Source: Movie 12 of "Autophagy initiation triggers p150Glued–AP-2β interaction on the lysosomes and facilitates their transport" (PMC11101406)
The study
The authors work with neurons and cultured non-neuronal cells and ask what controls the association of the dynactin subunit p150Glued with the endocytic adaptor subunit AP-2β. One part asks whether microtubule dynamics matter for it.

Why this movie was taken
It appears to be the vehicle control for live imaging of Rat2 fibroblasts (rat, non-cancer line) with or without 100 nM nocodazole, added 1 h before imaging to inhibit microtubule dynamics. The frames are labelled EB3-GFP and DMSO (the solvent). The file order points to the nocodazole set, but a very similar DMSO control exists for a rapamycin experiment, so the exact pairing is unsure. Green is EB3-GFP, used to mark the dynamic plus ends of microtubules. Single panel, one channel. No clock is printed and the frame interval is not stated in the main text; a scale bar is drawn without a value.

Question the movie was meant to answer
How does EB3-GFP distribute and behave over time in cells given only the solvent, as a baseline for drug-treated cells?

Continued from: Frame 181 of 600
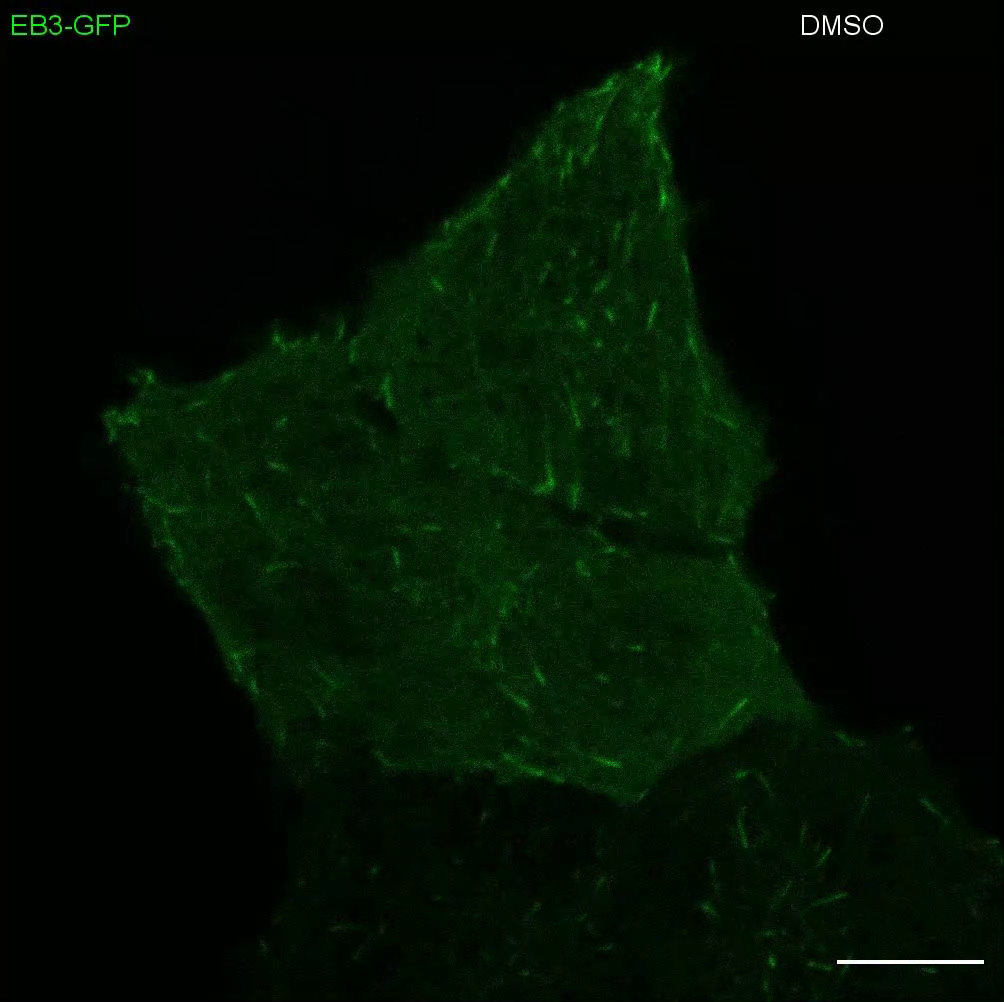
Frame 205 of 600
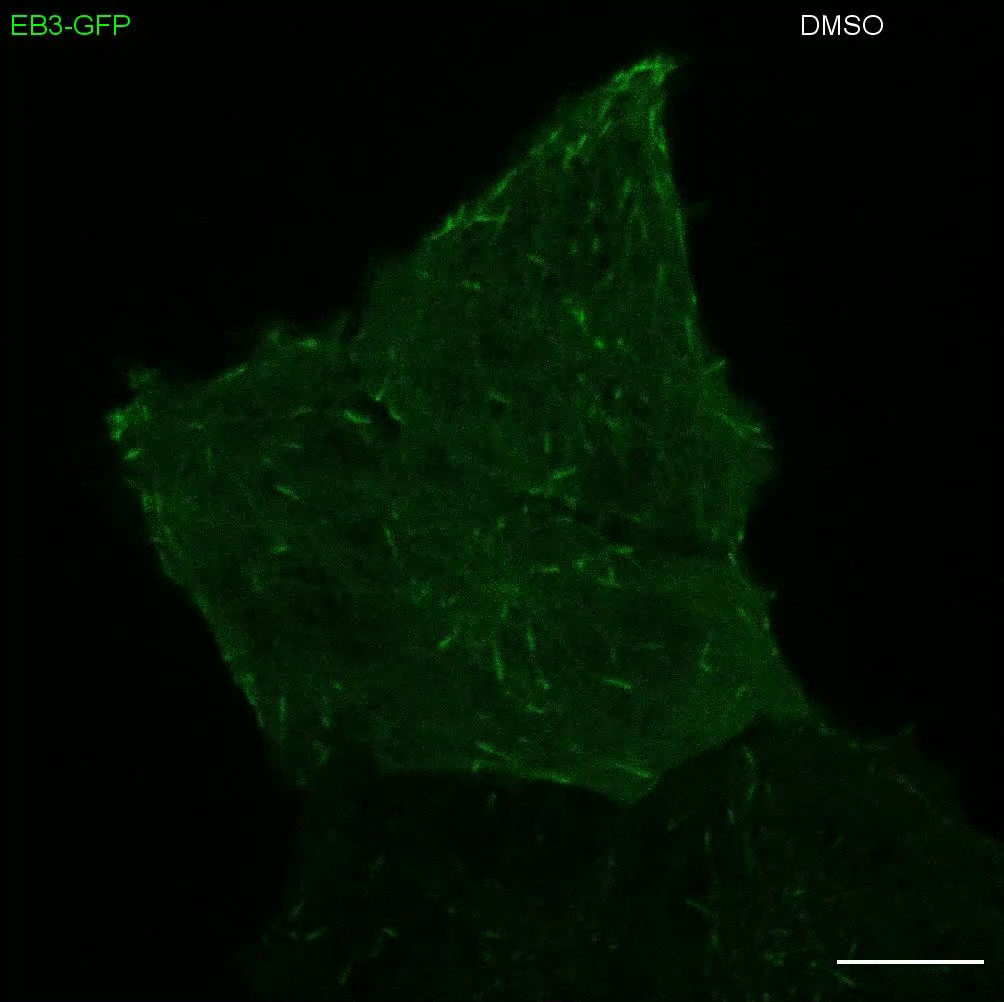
Plus ends in the brighter cell keep growing, and the encounter at the EB3-poor band now looks more like deflection than a stop. The inward-pointing arm of the hooked streak shortens and disappears, while EB3 persists in streaks running along the band's edge, as expected if an end turned and its older lattice matured behind it. Two crossing microtubules remain possible.

At the protrusion's long margin, EB3 builds up where an oblique streak meets the edge. The oblique streak stays nearly in place while edge-parallel EB3 lengthens away from the tip, so at least one end probably grows along the cortex from this site. A similar streak brightens beside the small dark area as the one on its other side weakens.

The two round spots brighten again, but they no longer behave as fixed dots. The brighter one has stretched into a short wedge and crept tipward by about half a comet length, and the other has shifted slightly. Ends growing obliquely through the focal plane, and then more nearly within it, explain this better than stable aggregates.

Longer comets again spread from the putative organising centre toward the neighbour, whose own radial array has become less distinct, perhaps partly through focus.

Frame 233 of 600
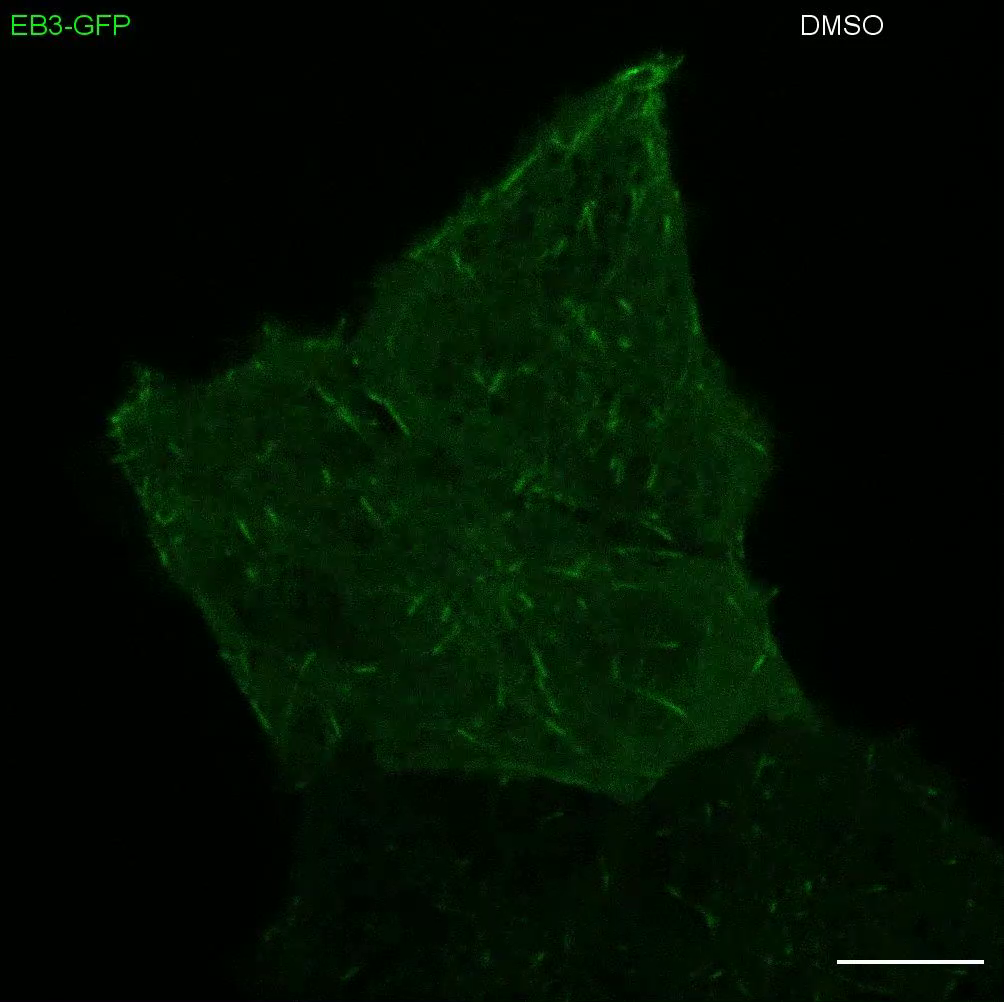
Plus ends across the brighter cell keep growing, and fixed structures increasingly look like tracks for them. Beside the small EB3-poor area, one streak's front advances steadily toward the notched margin by more than a comet length while its tail persists, so it is a travelling end. On the opposite side, two dashes join into one line that also lengthens inward, suggesting several ends on a shared track, or EB3 retained on slowly maturing lattice. Meanwhile the area narrows to a slit, perhaps a membrane fold, but no marker identifies it.

Streaks now also run along and into the EB3-poor band toward the concave margin, so my suggestion that it excludes microtubules was too strong; it may guide them.

On the protrusion's long margin, the oblique streak gives way to edge-parallel EB3. Farther from the tip, a short comet meets this edge signal, forms a brief V and fades, while another creeps toward the same margin. At the tip, EB3 outlines a small loop, perhaps microtubules bending back, a possible source of inward-growing ends.

Comets form a file from the putative organising centre toward the neighbour, while streaks at the shared border fade.

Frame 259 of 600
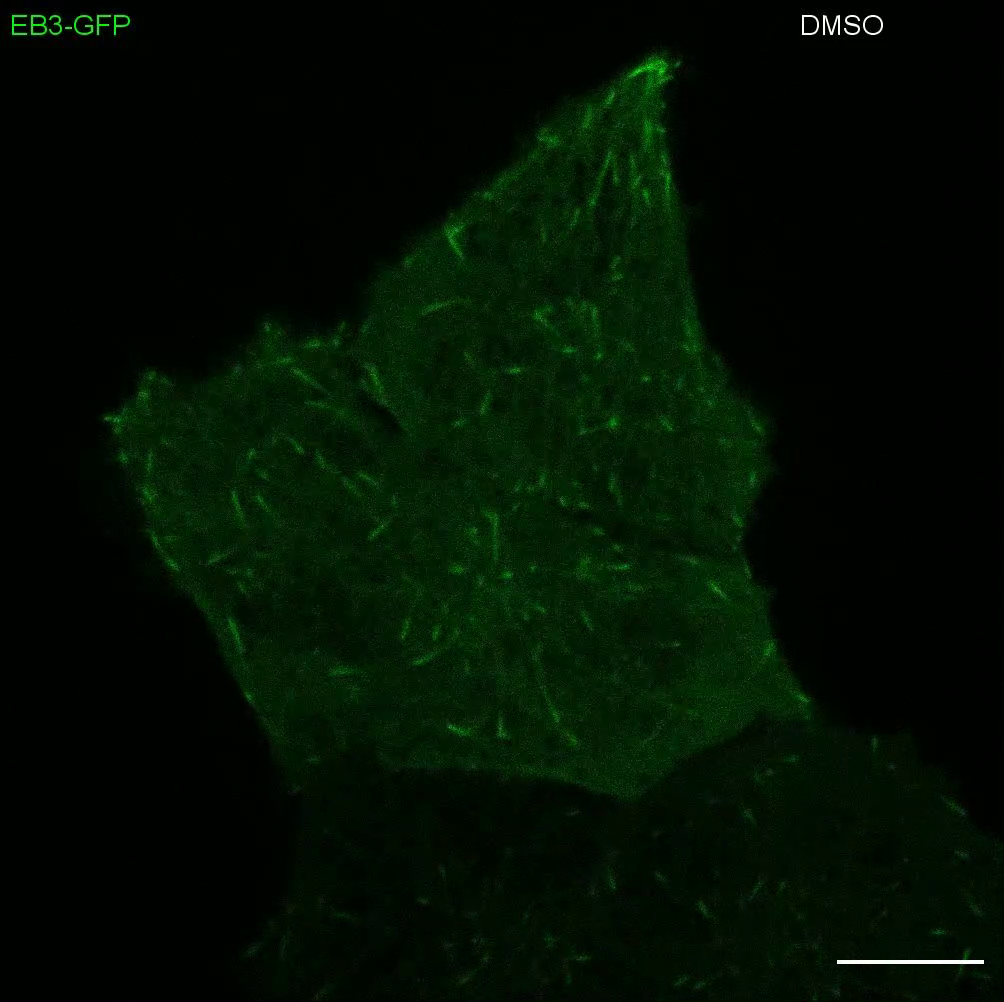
Microtubule growth now carries many plus ends outward to the cortex of the brighter cell. At the protrusion's long margin, an oblique comet creeps to the edge, then brightens and gains an edge-parallel arm. It is probably slowing and starting to turn, or meeting an end already there. Meanwhile the older edge-parallel EB3 breaks into short dashes, as expected when earlier arrivals stop growing and their lattice matures. Another comet appears in the interior, lengthens, and travels along a shallow curve toward the free margin. In the distal protrusion, a V-shaped signal becomes a long streak extending tipward, and the tip loop collapses to a line, so it is weak evidence for microtubules bending back.

On both sides of the EB3-poor slit, ends now head for the notched margin. On one side the streaks fan out and keep advancing. On the other, the inward part of the long line fades while a new bright streak grows outward from beside it. The slit outlasts these individual ends, so it is more lasting than the microtubules that line it.

Comets again radiate from the putative organising centre, which probably replaces ends lost at the cortex. Growth shows no decline in either cell.

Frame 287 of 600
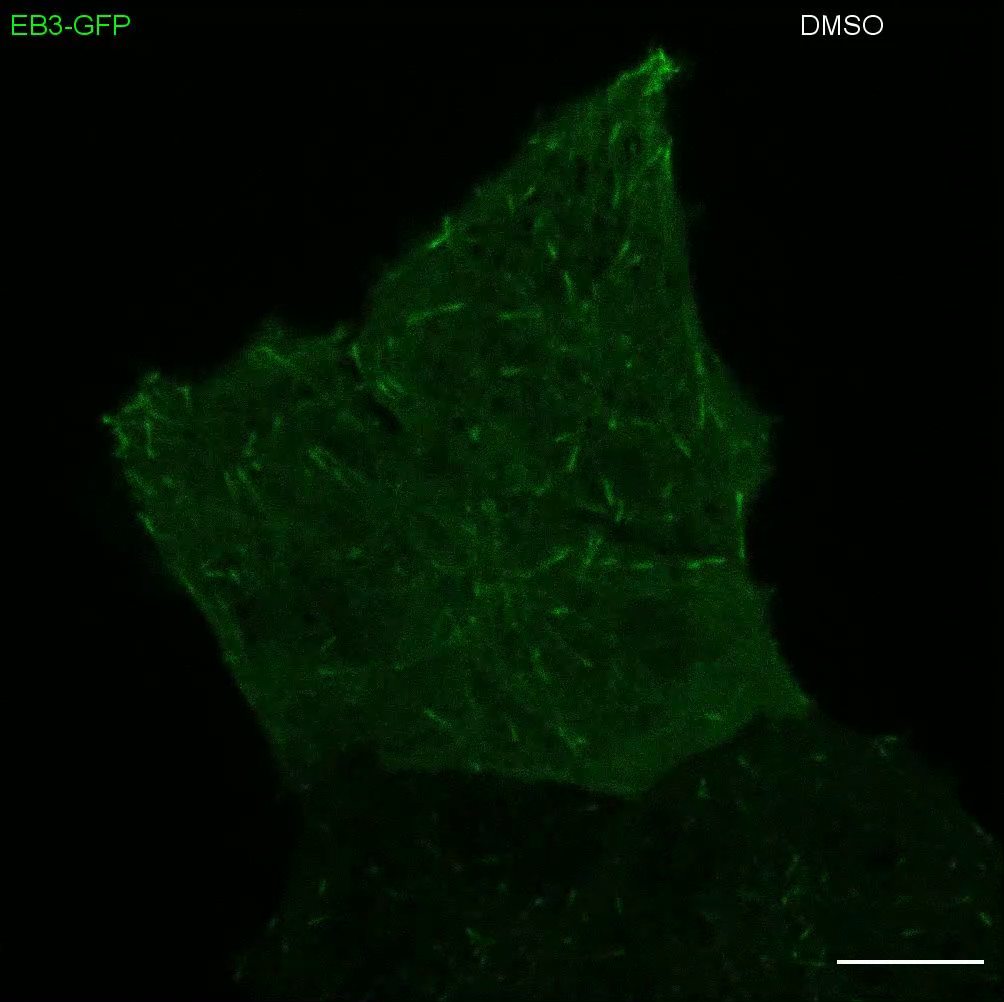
EB3 at the long margin of the protrusion now leaves the contact site in two directions. The oblique arm shortens from the rear while its front holds at the edge, leaving a compact bright spot. One streak then extends along the margin, away from the tip, as expected if an end stalls briefly and turns. A second, short arm also points outward from the same spot, so a single turning microtubule does not explain everything; at least two ends probably meet here.

The curved interior streak heading for the free margin barely advances yet lengthens and stays bright. The "travelling" I described was short-lived; several ends may now share that track, or its lattice may be maturing slowly.

Elsewhere, EB3 lengthens along the protrusion's opposite side and at the concave margin. A file of dashes lines the EB3-poor band, and paired streaks run beside the slit, strengthening the idea that these structures guide ends.

EB3 thins at the corner shared with the neighbour but gathers at the far free corner, so cortical growth is redistributed. Comets near the putative organising centre look fainter, possibly partly from focus, but growth continues in both cells.

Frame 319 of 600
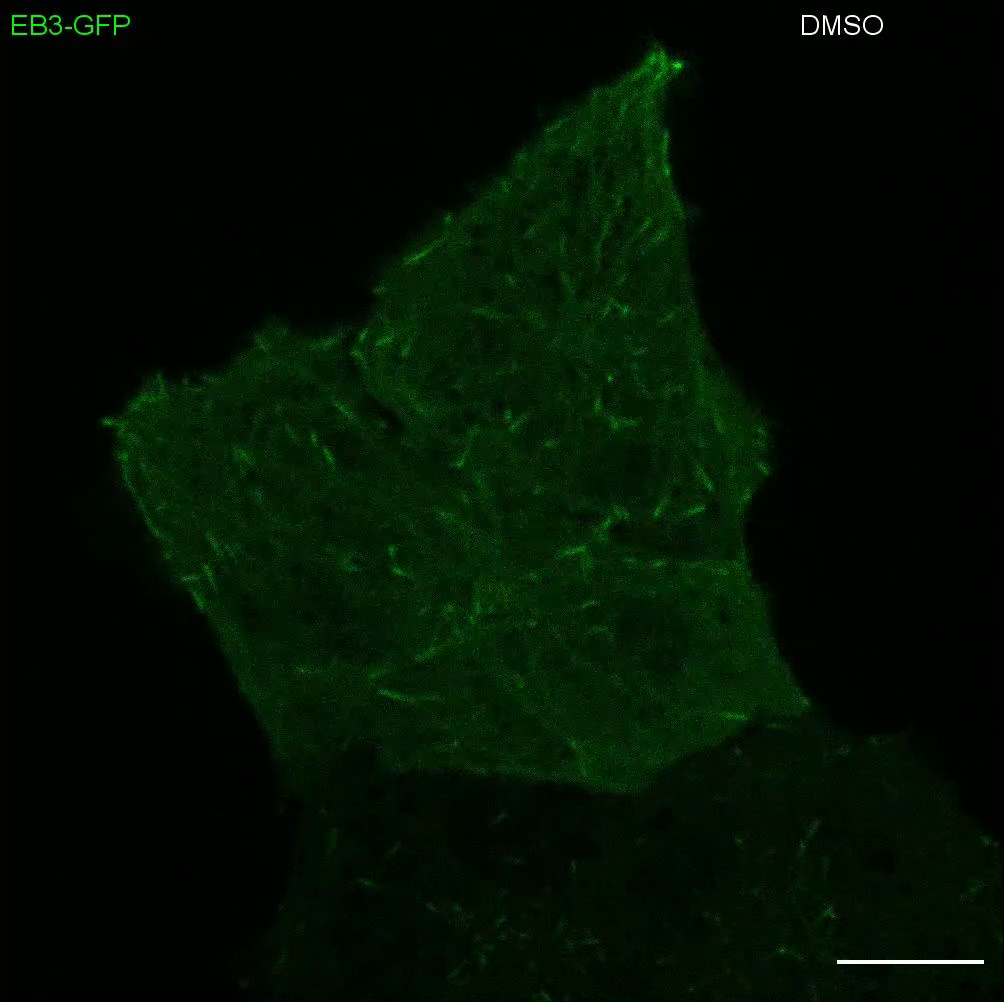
The cortical turn seen before is now followed by uneven growth. On the protrusion's long margin, the edge-parallel streak first barely advances, then draws out and moves on, away from the tip, toward the end of the interval. The short arm that pointed outward shrinks to a dot. The cortex therefore seems to slow an end without stopping it and to let it grow on along the edge, though a second end supplying this streak is still possible.

Interior tracks have different lifetimes. The curved streak heading for the free margin fades early, while one nearer the protrusion lengthens, holds almost in place, then disappears late, as expected if EB3's binding sites mature once tubulin addition slows or stops.

Comets line a diagonal path between the putative organising centre and the inner end of the EB3-poor band, then a cluster of short comets forms around the centre, so its earlier faintness was not lasting loss of nucleation. At the far free corner, EB3 thins while streaks extend along the adjoining free side. Faint lengthwise filaments reappear in the distal protrusion, probably weak lattice labelling or a focus change. Growth persists in both cells.

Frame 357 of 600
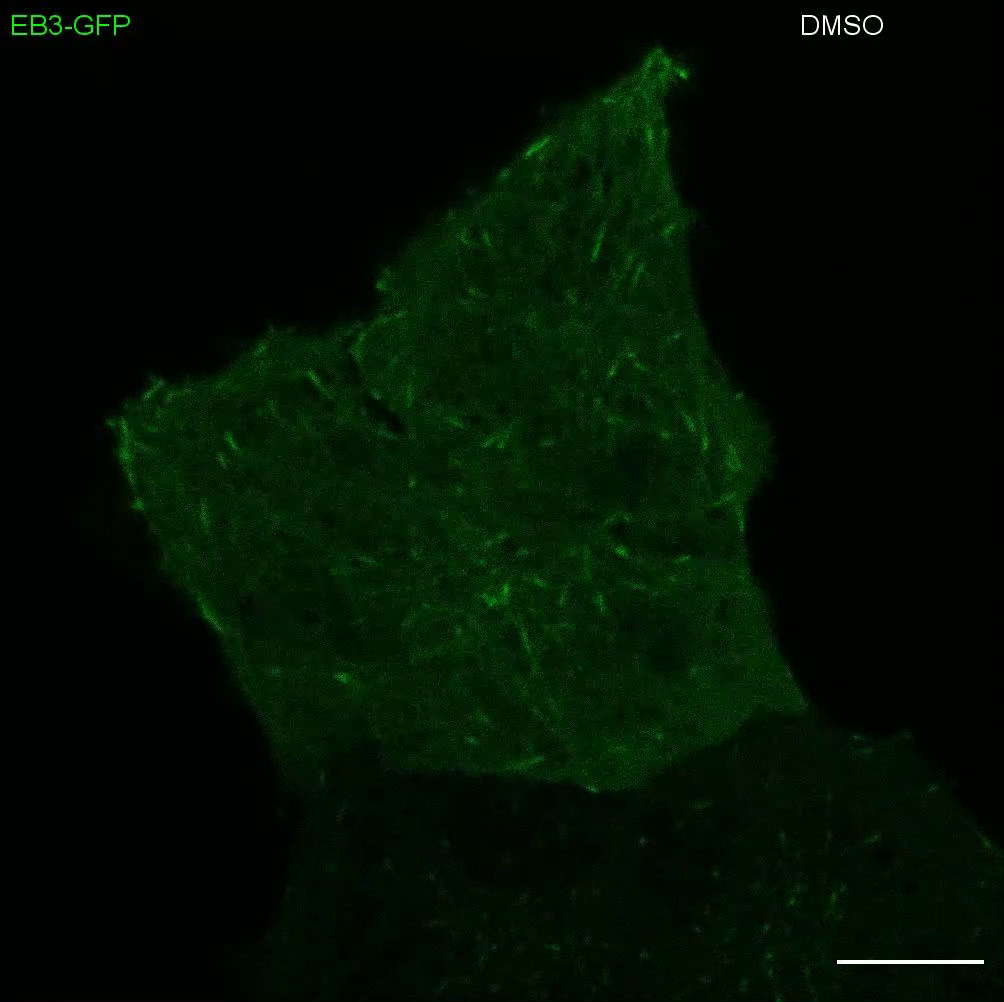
The putative organising centre again becomes a strong source of growing plus ends. The file of comets along the diagonal toward the EB3-poor band dims and breaks up. Then a compact cluster brightens at the centre and short comets surround it, with one long streak pointing toward the neighbour. EB3 near the centre has about doubled since its low point, but patches elsewhere in the cell vary as much, so this could be the chance arrival of several ends in focus rather than a change in nucleation.

Beside the slit, one comet creeps inward from the notched margin by about its own length, so ends do not only fan outward there, as I emphasised earlier. At the concave margin, a slowly arriving streak is joined by edge-parallel EB3, consistent with another cortical turn. On the protrusion's long margin, the redirected end's streak fades and a new one appears nearer the tip, so cortical growth has moved to another site.

The EB3-poor band grows shallower as its border streaks weaken. It is therefore less fixed than I implied, although focus could contribute. Comets persist in the neighbour.

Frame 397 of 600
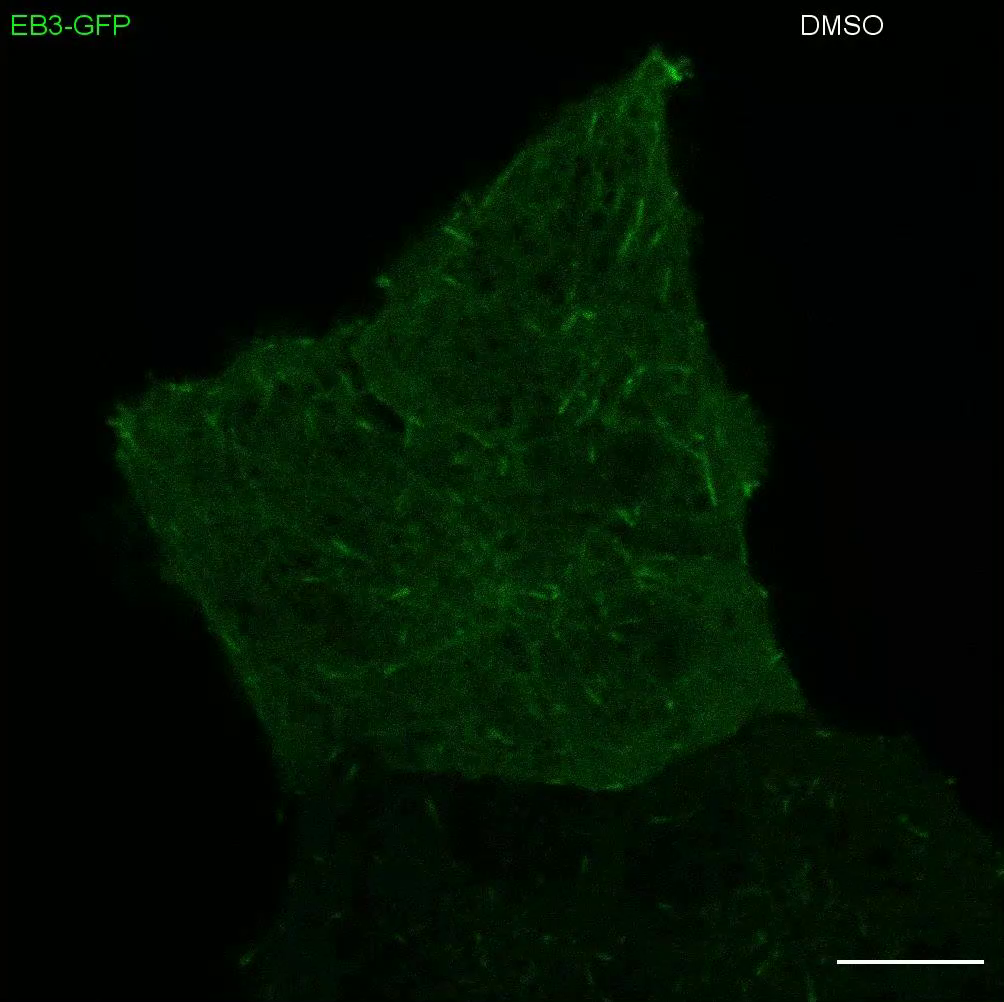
Several microtubules at the base of the protrusion now grow inward side by side. A small group of parallel EB3 dashes lengthens there and creeps away from the tip by about a comet length. Mixed polarity in this region is therefore not limited to isolated ends. These microtubules probably share a guiding bundle, though local non-centrosomal nucleation is also possible.

Closer to the concave margin, one plus end grows steadily. Its long streak pushes its front toward the edge while a fainter, angled trail appears behind it. This could be a bent microtubule that keeps EB3 on maturing lattice, or a second end joining the same path.

The compact cluster at the putative organising centre disperses. Comets fan out near the inner end of the EB3-poor band, then thin.

EB3 along the long free side and the protrusion's long margin has by now fallen to about a third of its starting level, although comets in the interior are as numerous as ever and the diffuse EB3-GFP has not dimmed. A rounded area between the protrusion and the band has darkened over the same period. Both fit a focal plane rising from the basal cortex toward the nucleus, though real loss of cortical ends cannot be excluded.

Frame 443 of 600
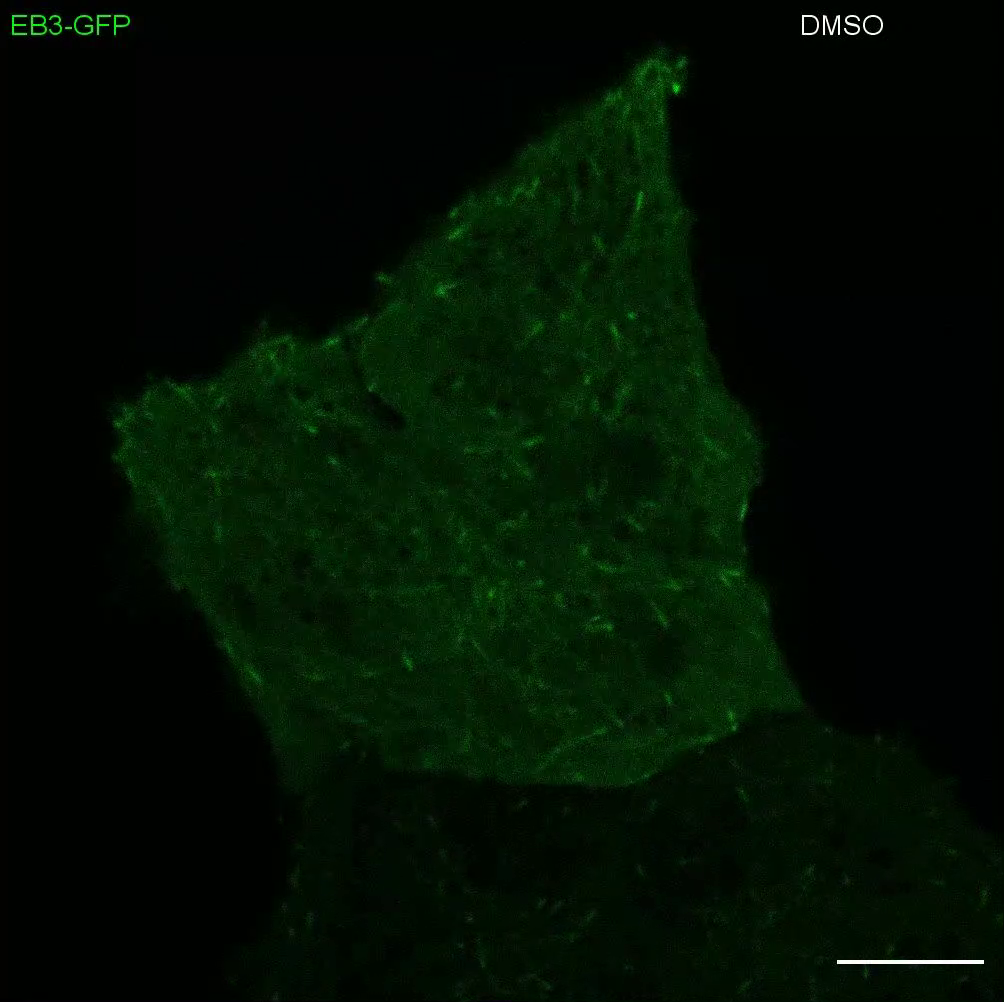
Growth near the concave margin now ends in arrest, with no visible turn along the cortex. The long EB3 streak seen heading there advances in shrinking steps, totalling nearly its own length, almost stops just short of the edge, dims and vanishes. Slowed tubulin addition followed by lattice maturation fits this, though the end could also have left focus. A small V-shaped signal near the EB3-poor band stays put, brightens briefly, then fades, so it is probably stalled or crossing ends.

At the base of the protrusion, the group of parallel inward dashes thins out. From a bent EB3 spot closer to the tip, a new streak curves inward, then slows. Inward growth therefore persists by replacement, while the shared path noted before was short-lived.

EB3 leaves the slit's inner end, yet the slit remains sharply EB3-poor, so it does not depend on those ends. By now, short scattered comets outnumber long streaks in the cell's interior, but growth continues in both cells.

